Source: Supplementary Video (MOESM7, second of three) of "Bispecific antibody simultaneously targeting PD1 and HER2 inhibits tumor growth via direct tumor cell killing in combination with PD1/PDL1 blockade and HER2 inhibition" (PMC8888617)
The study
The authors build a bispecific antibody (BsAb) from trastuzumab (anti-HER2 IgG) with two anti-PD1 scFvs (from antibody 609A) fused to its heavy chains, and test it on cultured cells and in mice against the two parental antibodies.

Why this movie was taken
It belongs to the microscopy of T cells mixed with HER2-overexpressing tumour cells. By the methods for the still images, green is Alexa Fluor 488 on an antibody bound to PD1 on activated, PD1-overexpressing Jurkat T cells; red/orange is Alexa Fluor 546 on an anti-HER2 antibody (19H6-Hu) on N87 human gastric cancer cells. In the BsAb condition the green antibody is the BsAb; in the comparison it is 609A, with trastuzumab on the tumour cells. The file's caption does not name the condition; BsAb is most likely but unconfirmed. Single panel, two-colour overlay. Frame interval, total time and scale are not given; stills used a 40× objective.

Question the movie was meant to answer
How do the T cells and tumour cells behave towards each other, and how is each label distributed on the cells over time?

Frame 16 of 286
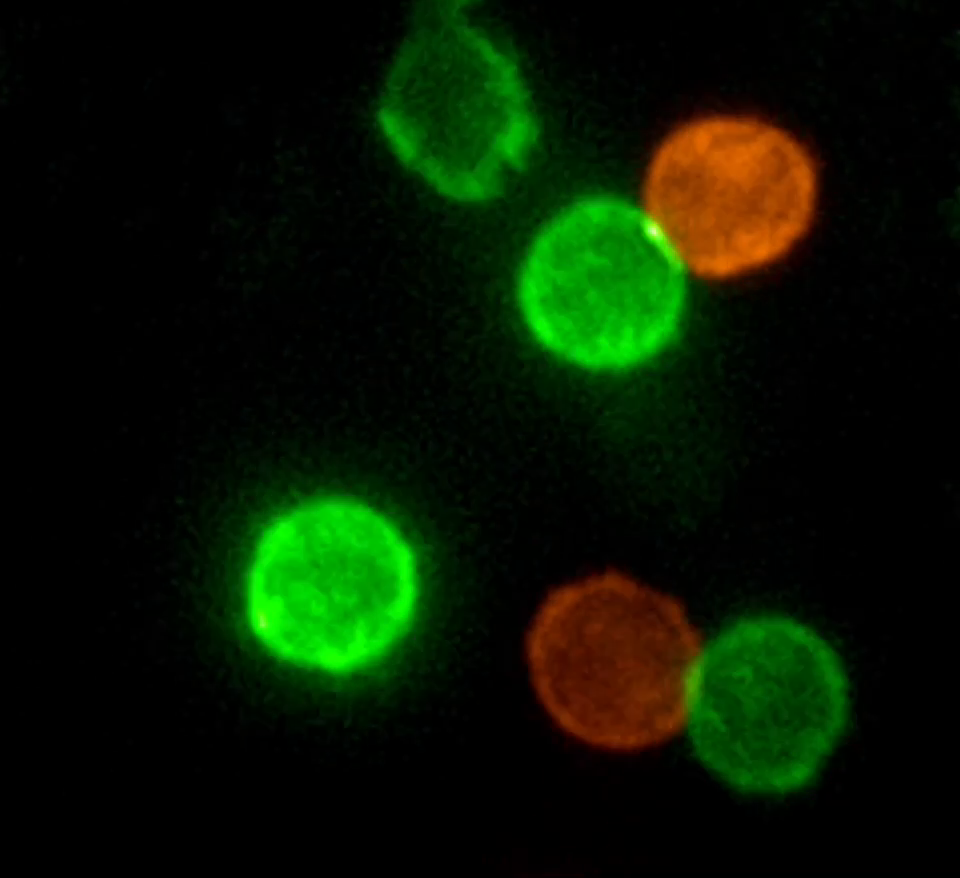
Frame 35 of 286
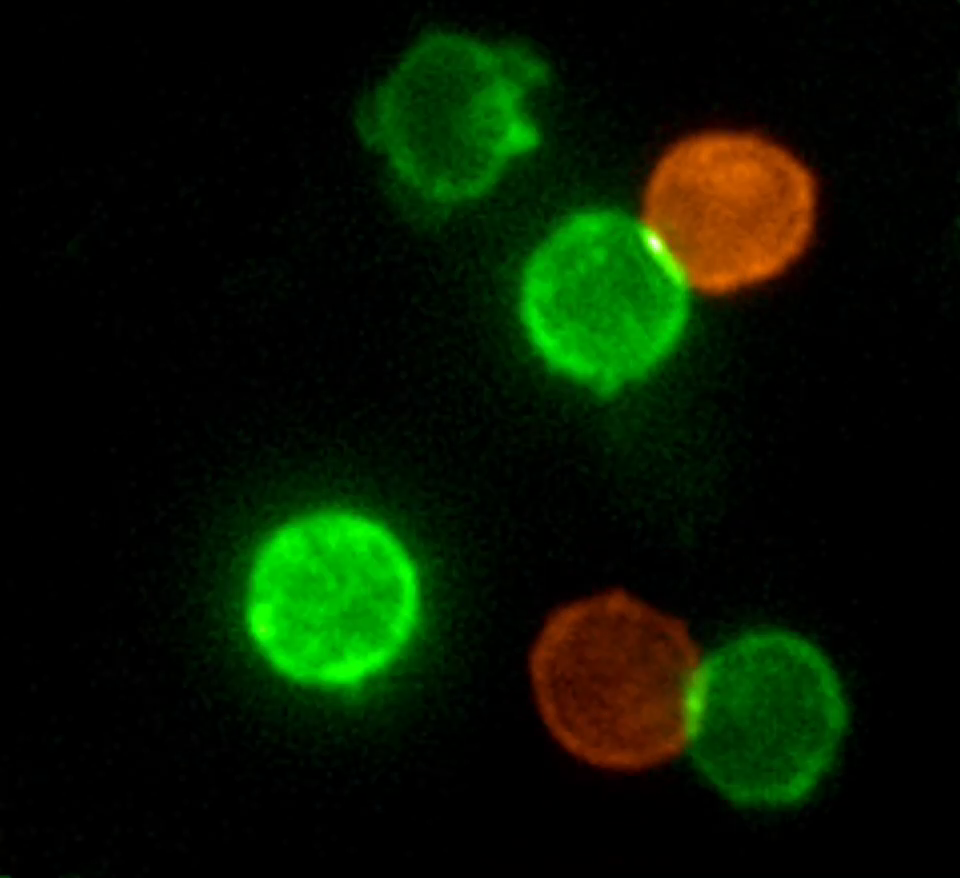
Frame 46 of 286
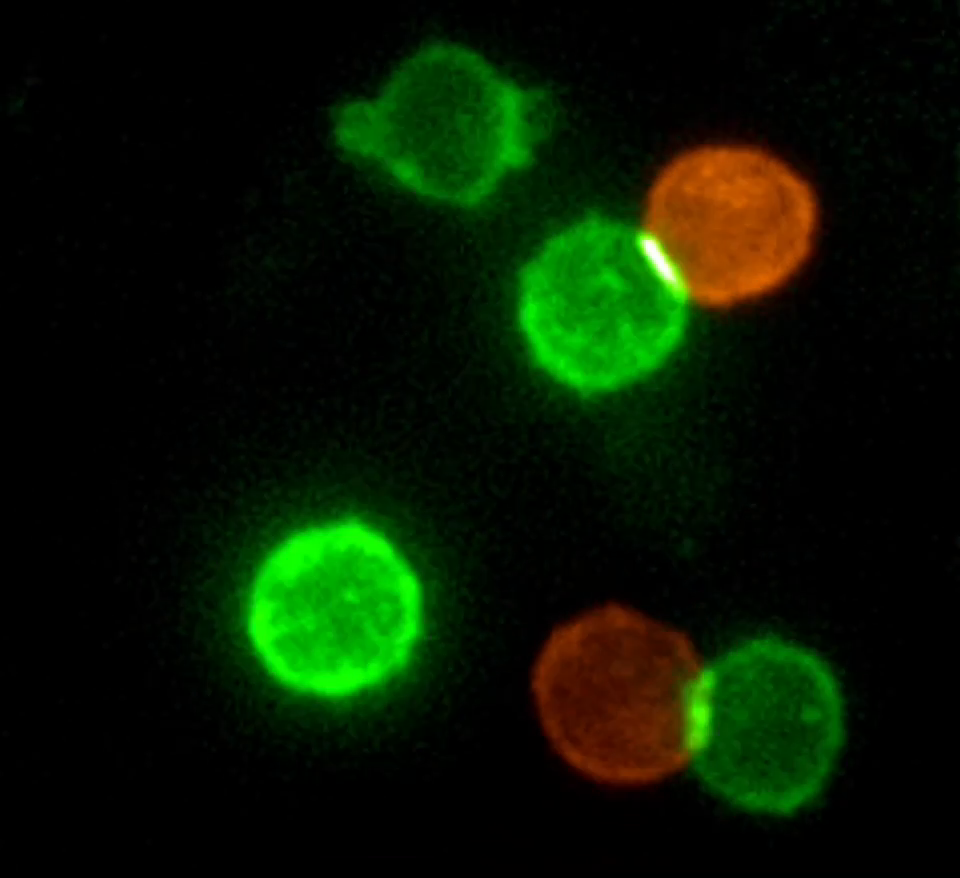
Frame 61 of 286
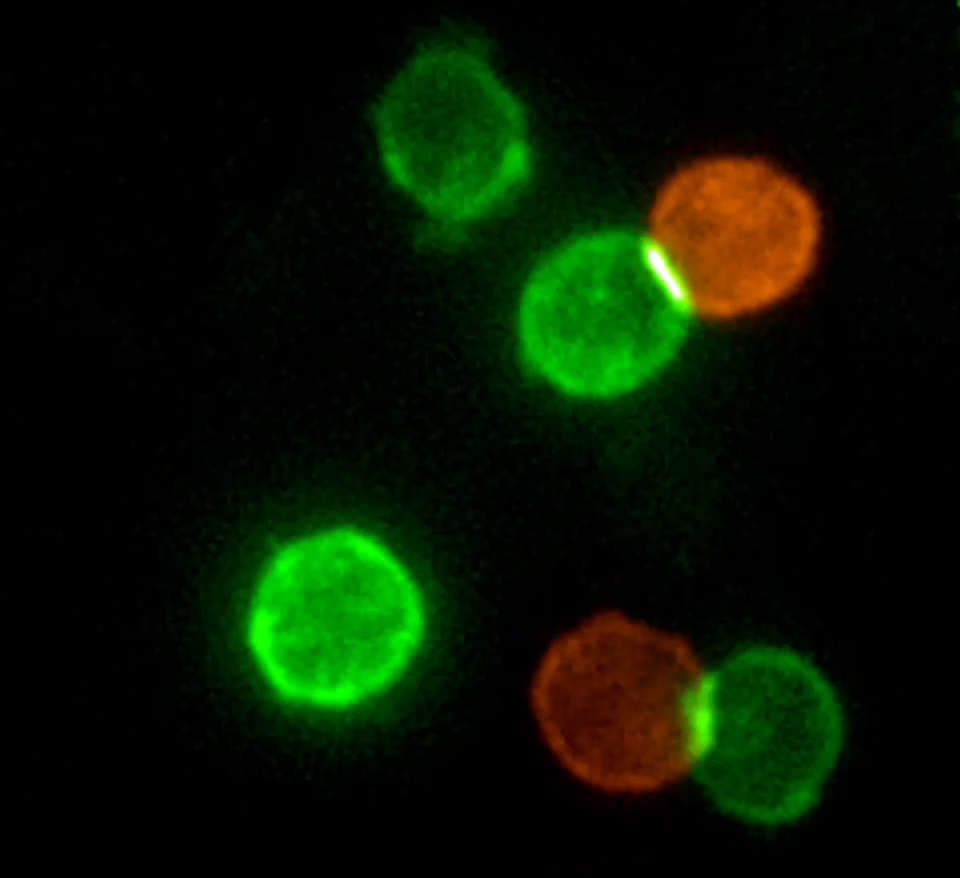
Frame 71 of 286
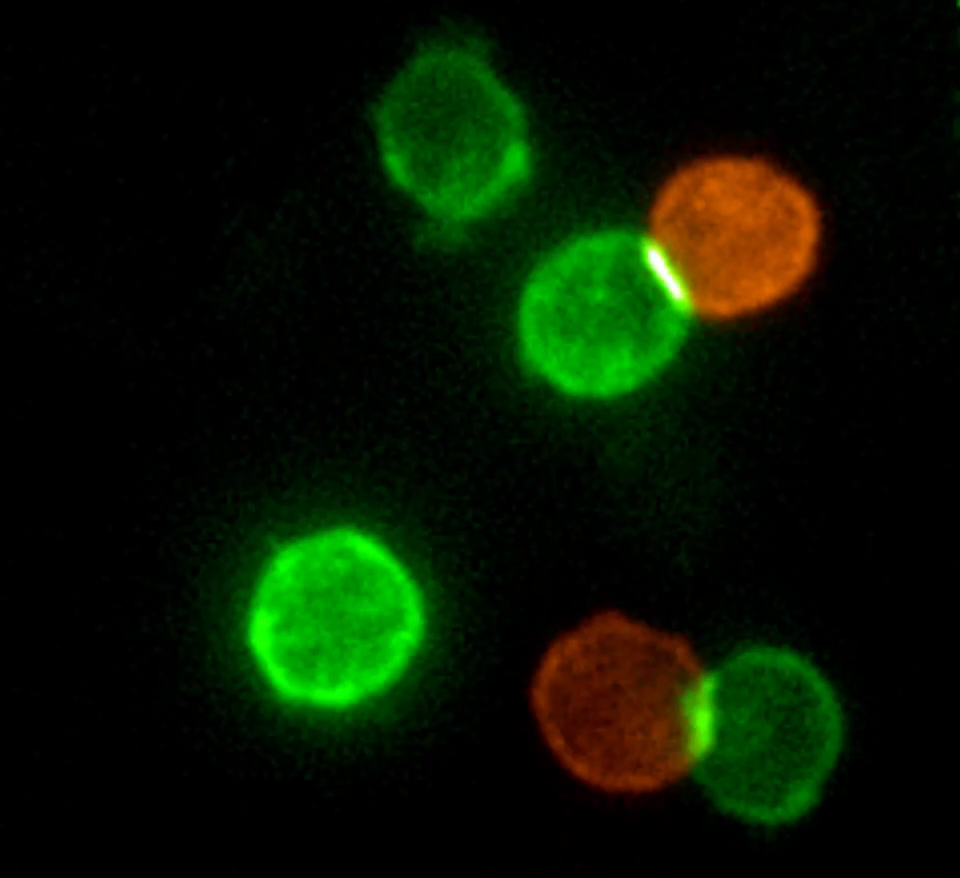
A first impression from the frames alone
PD1-bound antibody gathers at the contacts without matching HER2 gathering. Seen: PD1-bound antibody goes from an even rim to a saturated band (upper pair) and a bright strip (lower pair). Where the lower strip is unsaturated, HER2 is no stronger than on the free tumour rim, and neither tumour cell's free rim is obviously depleted. Established: a mobile receptor can be trapped by ligands on the opposite membrane, and abundant, slow or cytoskeleton-held HER2 need not move. Inference: the junction may be a one-sided sink in which HER2 acts as a dense, nearly fixed capture surface and PD1 supply limits the number of bridges. Antibody handed over to HER2 within the cleft would look the same, because the antibody carries the label, not PD1.

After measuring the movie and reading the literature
Antibody gathers at the contact, HER2 label doesn't
When T cells carrying a two-headed antibody touch HER2-rich cancer cells, the antibody gathers at every contact (7 of 7), but at the only 3 contacts where the HER2 label can be read it shows no comparable build-up; why is untested.

What could not be tested comes first: these are compressed, merged colours; the red marks an anti-HER2 antibody, not HER2; no movie shows the 609A control; no mobility or copy number is available. The cause is inference.

The T cells carry a green antibody that grips PD1 with one end and can grip HER2 with the other; the tumour cells carry an orange antibody on HER2. Green gathers at 7 of 7 contacts in three movies. In the one T cell measured, junction green rose about eightfold while the rest of the cell lost 64%; a T cell touching nothing lost 21%. So label moved into the contact. The paper says as much: PD1 is rearranged into 'PD1 synapses'.

The orange label can be read at only 3 of 7 contacts, on two tumour cells. The upper band here looks white, but blue and red rise together there and on a lone T cell's bright spot: the display overflows. At the lower pair, before green clips, orange at the contact is 0.81 of the free rim, close to its starting 0.87. MOESM6 gives 0.68 and 0.74. Mid-green pixels can lose up to about 20 levels of red; allowing for that, the ratios become 1.01, 0.86 and 0.92. None shows a gain like the green one.

Measurements against this reading: the lower-pair ratio climbs late, to 1.24 with clipped pixels and 0.96-1.11 without; one MOESM6 point reaches 1.12, or 1.31 corrected. A HER2 gain up to about 30% could hide, and depletion is unproven. The HER2 panel of Fig. 5d, by eye, shows rings without bands.

The simplest account is trapping: antibody-laden PD1 wanders into the contact and is held by plentiful HER2. If HER2 outnumbers PD1, its density need not visibly change. The reader's further step, that HER2 is nearly fixed, is not shown. Nor can the movie tell whether PD1 stays attached or antibody passes to HER2. Dense antibody masking the orange label is the main specific rival; use of 19H6-Hu with trastuzumab in the paper's control argues mildly against it.

CD3 bispecifics are reported to cluster the tumour target: FcRH5 on cells (PMC5357723) and Her2 on bilayers (PMC12146755). What is left as new is small: a time-resolved measurement, at three contacts, of an asymmetry the source's own still already displays without comment in the passages read. I rate the observation real, the explanation plausible and untested.

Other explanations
1. HER2 gathers but its label is displaced, blocked or quenched by BsAb (about 15%). For: at the left MOESM6 contact red goes from 1.2-1.7 of free rim before docking to 0.55-0.93 after; the right one from 0.95-1.36 to 0.61-1.12. Against: the paper uses 19H6-Hu together with trastuzumab in its control. Its epitope was not found.
2. Modest HER2 gathering (below about 30%) concealed by cross-talk, clipping and widefield blur (about 18%). For: red deficit over mid-green pixels, late lower-pair rise. Against: a 20-level correction gives mean ratios of only 1.01, 0.86 and 0.92. That correction was estimated in glow, not calibrated on bright junction pixels.
3. Antibody handed over to HER2 in the cleft: cannot be separated and may be part of the best explanation. Lower-pair free tumour-rim green falls 37 to 25 with red, so handed-over antibody does not visibly spread.
4. Active T-cell polarisation or PD1 signalling (about 5%): untested.
5. Two overlapping membranes (<3%): cannot drain a T-cell rim by 64%.

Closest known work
Nearest: PMC8888617 (source, opened in part): same PD1 redistribution, and Fig. 5d already displays ring-like HER2. Left as new: only the measurement over time that red does not gather at 3 readable contacts.
PMC5357723 (opened in part): anti-FcRH5/CD3 bispecific, robust clustering of the tumour target itself; same bridge geometry, opposite target-side behaviour; other target, CD3 not PD1.
PMC12146755 (opened in part): CD3-Her2 engagers on bilayers; Her2 accumulates at the synapse centre; Her2 is on a bilayer, not a living cell.
PMC9863865 (review, opened in part): cites the source for PD-1 recruitment; passages shown say nothing on HER2 behaviour.
PMC7838078 (opened in part): anti-EGFR/CD3; overlapping EGFR and CD3 stain at contacts.
PMC8488633, PMC7344305 (title and opening only): TCR trapping at close contacts; ErbB2 distribution depends on actin.

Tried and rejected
White upper band as HER2 co-clustering: rejected, blue and red rise together and do so on a lone green cell.
HER2 depletion in the main movie: rejected; 0.87 already at frame 8 and 1.01 after cross-talk allowance.
Late lower-pair red rise as strong HER2 gathering: not accepted, coincides with clipping; unclipped pixels 0.96-1.11. A small rise stays open.
Fading as cause of T-cell rim loss: rejected for the one cell measured, -64% against -21%.
MOESM8 as a HER2 test: rejected, overflow; its earlier unclipped time points were not measured.
Cell rotation as cause of the fading red patch in MOESM6: not tested.

